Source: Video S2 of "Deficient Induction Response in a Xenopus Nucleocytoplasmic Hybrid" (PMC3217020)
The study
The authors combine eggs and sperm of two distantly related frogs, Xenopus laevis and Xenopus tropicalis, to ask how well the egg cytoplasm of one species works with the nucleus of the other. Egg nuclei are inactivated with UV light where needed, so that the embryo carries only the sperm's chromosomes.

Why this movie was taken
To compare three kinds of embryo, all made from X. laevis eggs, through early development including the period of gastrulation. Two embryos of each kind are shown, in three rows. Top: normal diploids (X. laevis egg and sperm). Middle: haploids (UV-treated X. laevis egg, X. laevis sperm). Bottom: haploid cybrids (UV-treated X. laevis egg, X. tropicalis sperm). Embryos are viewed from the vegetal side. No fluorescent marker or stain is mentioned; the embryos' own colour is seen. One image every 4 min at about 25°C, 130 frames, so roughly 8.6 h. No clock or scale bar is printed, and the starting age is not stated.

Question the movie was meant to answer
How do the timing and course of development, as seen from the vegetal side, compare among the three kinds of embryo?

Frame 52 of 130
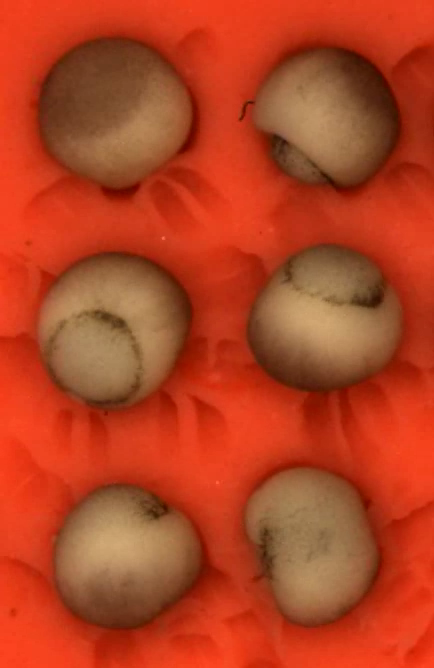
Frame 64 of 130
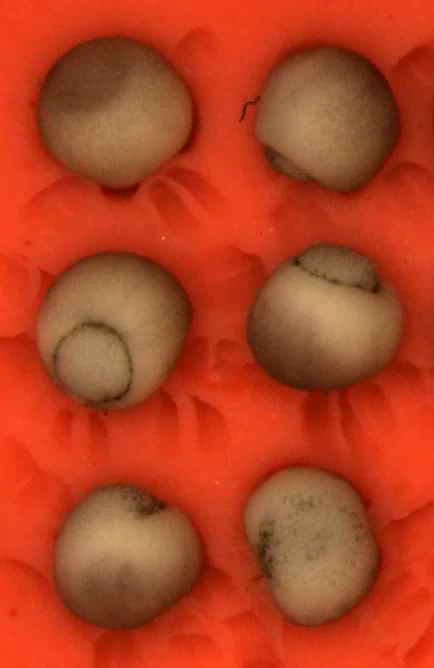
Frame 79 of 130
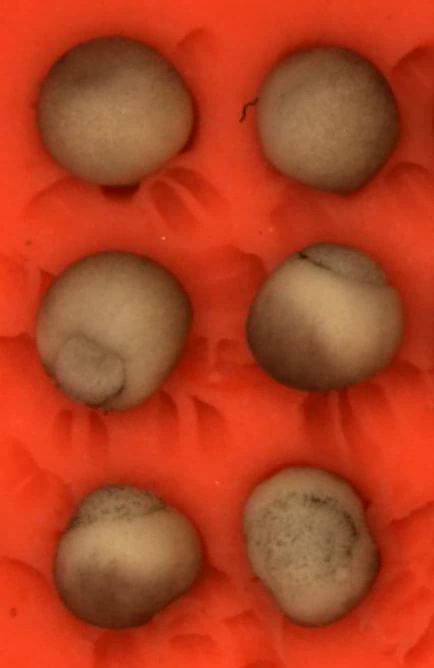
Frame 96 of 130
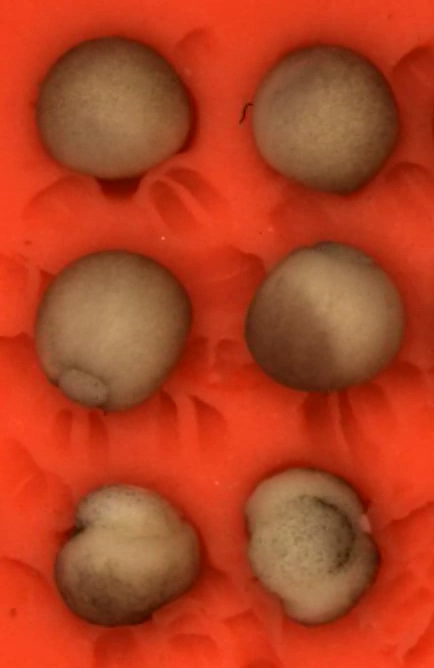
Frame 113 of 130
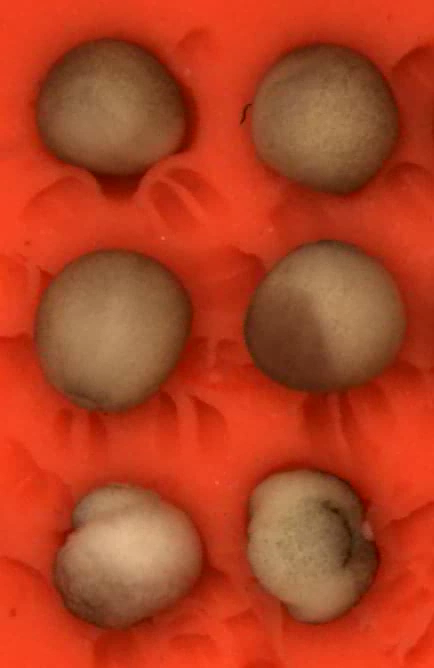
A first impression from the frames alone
Pigment concentration switches from the first lip to the opposite side in both cybrids, perhaps as a sweep across the yolk. Seen: in each cybrid the dense first patch breaks up (about frames 67-79) while speckles appear over the intervening yolk. A new dense arc or notch then forms on the opposite side (about frames 78-96). Neither yolk mass is enclosed in an orderly way. Established: bottle-cell apical constriction concentrates pigment, normally from dorsal to ventral along the margin, with the dorsal lip remaining part of a ring. Inference: the constriction sequence may run without involution and convergence, leaving isolated dorsal and then ventral episodes. Alternatively, a contraction may travel through vegetal cells that normally do not constrict so strongly. Two embryos doing the same thing makes random damage less likely, but does not exclude it.

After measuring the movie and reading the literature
Cybrid's first lip spreads open, far lip forms
In one clearly visible embryo whose egg and sperm nucleus come from different frog species, the pigmented cells that start gastrulation came apart again on the outer surface and moved part-way across the yolk, while a late lip formed on the far side from other cells; a second such embryo looks similar but is seen too obliquely to be sure.

The tests that would establish cause cannot be run here: no cell outlines, fate markers, sections or further embryos. The material flow is clear in only one of two cybrids.

In a frog gastrula, bottle cells squeeze their outer faces and gather pigment into a dark lip. The lip rolls inward while the line spreads round the yolk. The reader reported that in cybrids pigment instead switches sides.

The basic change is real in both. In the right cybrid the first patch appears near frame 34, holds until about 70 and is mostly gone by 76, while a dark arc builds opposite. The left cybrid shows the same order, but at the edge of view. Light, drift and compression do not explain it.

'Switch' and 'sweep' need correcting. The far arc begins at frames 60-66, before the first patch collapses, and the top of the ring joins them. The speckles crossing the yolk are mostly moving material. From frame 68 to 94, 11 of 13 tracked first-patch speckles moved towards the far side and none reached the arc; starting at frame 70, 11 of 18 moved and 6 stayed. Of 10 arc spots tracked back, 3 had stayed, 6 had come from nearby yolk, 1 had moved the other way and none came from the first patch. So the patch was stretched open, and the arc was gathered from other cells. Rotation does not explain this in the right cybrid, but explains much of the left one's movement.

The rest of the ring was late: 25-36 frames after the first site, against 4-15 in two haploids and a diploid, though the regions compared are not anatomically matched. Haploid first-lip speckles did not disperse in the windows tested (10 of 10 moved 10 pixels or less).

Normal dorsal bottle cells re-spread at about stage 11. The best reading, an inference, is that re-expansion happens in cybrids too but is exposed because the lip does not roll in. Haploid fading supports a shared timetable only weakly: one side of the ring faded almost together with the first lip, and the cybrid patch faded later. That the lip was pulled open by the far side is not excluded. A contraction wave is not supported.

The paper reports normal onset, then failure to close, and says cybrids never look like stage 11. The passages and figures opened do not describe this sequence. Video S1 cannot test it. This is a modest new case of known cell behaviour.

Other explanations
R1. The first lip is pulled open by the far side or by yolk pressure rather than re-expanding by itself. For: far contraction starts first; stretching at the patch and compression towards the arc. Against: nothing decisive. About 30%; may act together with the best explanation.
R2. Whole-embryo rotation. For: left cybrid, about 13 degrees fitted. Against: in the right cybrid the far spots stay, the lower margin below y about 620 barely moves, and residuals are opposite at the two ends. Below 5% as sole cause; a real confounder in the left cybrid.
R3. A contraction wave through vegetal cells. For: some new speckles appear at top and right at frames 58-64 before the flow; occasional apical constriction of vegetal surface cells is known (PMC5589415). Against: tracked speckles move as material. About 5%.
R4. Dying tissue. For: Table 1 gives 28% of cybrids dying between stages 9 and 13 and 33% between 13 and 19; the left cybrid swells and pales from about frame 108. Against: ordered arc and similar order in both. About 7% as sole cause.
R5. Lighting, focus or compression: excluded as cause.

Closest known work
Nearest: PMC3217020 (opened in part): same movie and the failure to close. Left as new: first-lip dispersal by tracked material flow, and the late far arc of other cells, in one cybrid clearly.
PMC5896886 (opened in part): dorsal bottle cells begin to re-spread at stage 11. Same behaviour in normal tissue; not exposed on a cybrid surface.
PMC9064293 (opened in part): predicts squeezed-out endoderm or failed closure when convergence and vegetal rotation are uncoordinated. Same family of failure; no cybrids.
PMC5589415 (opened in part): vegetal surface constricts moderately; occasional apical constriction.
PMC6288844 (abstract only): hybrid size, not this.
Hardin and Keller 1988 seen only as a citation. Nine searches of open papers.

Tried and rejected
Dense optical flow did not follow speckles; replaced by forward-backward template tracking, which recovered the visible haploid lip advance (46 of 53 tracks). The fixed band kymograph missed the left cybrid's speckles. The haploid 'ventral' wedge gave no usable signal at the limb. My earlier reading that the arc's core was mainly made in place was narrowed: only 3 of 10 tracked arc spots stayed within 8 px, 6 moved in from nearby yolk. The claim that haploid first-in, first-out fading supports a timetable was weakened. Single rigid rotation rejected for the right cybrid only. Lighting, drift and codec rejected. Video S1 cannot show the event.

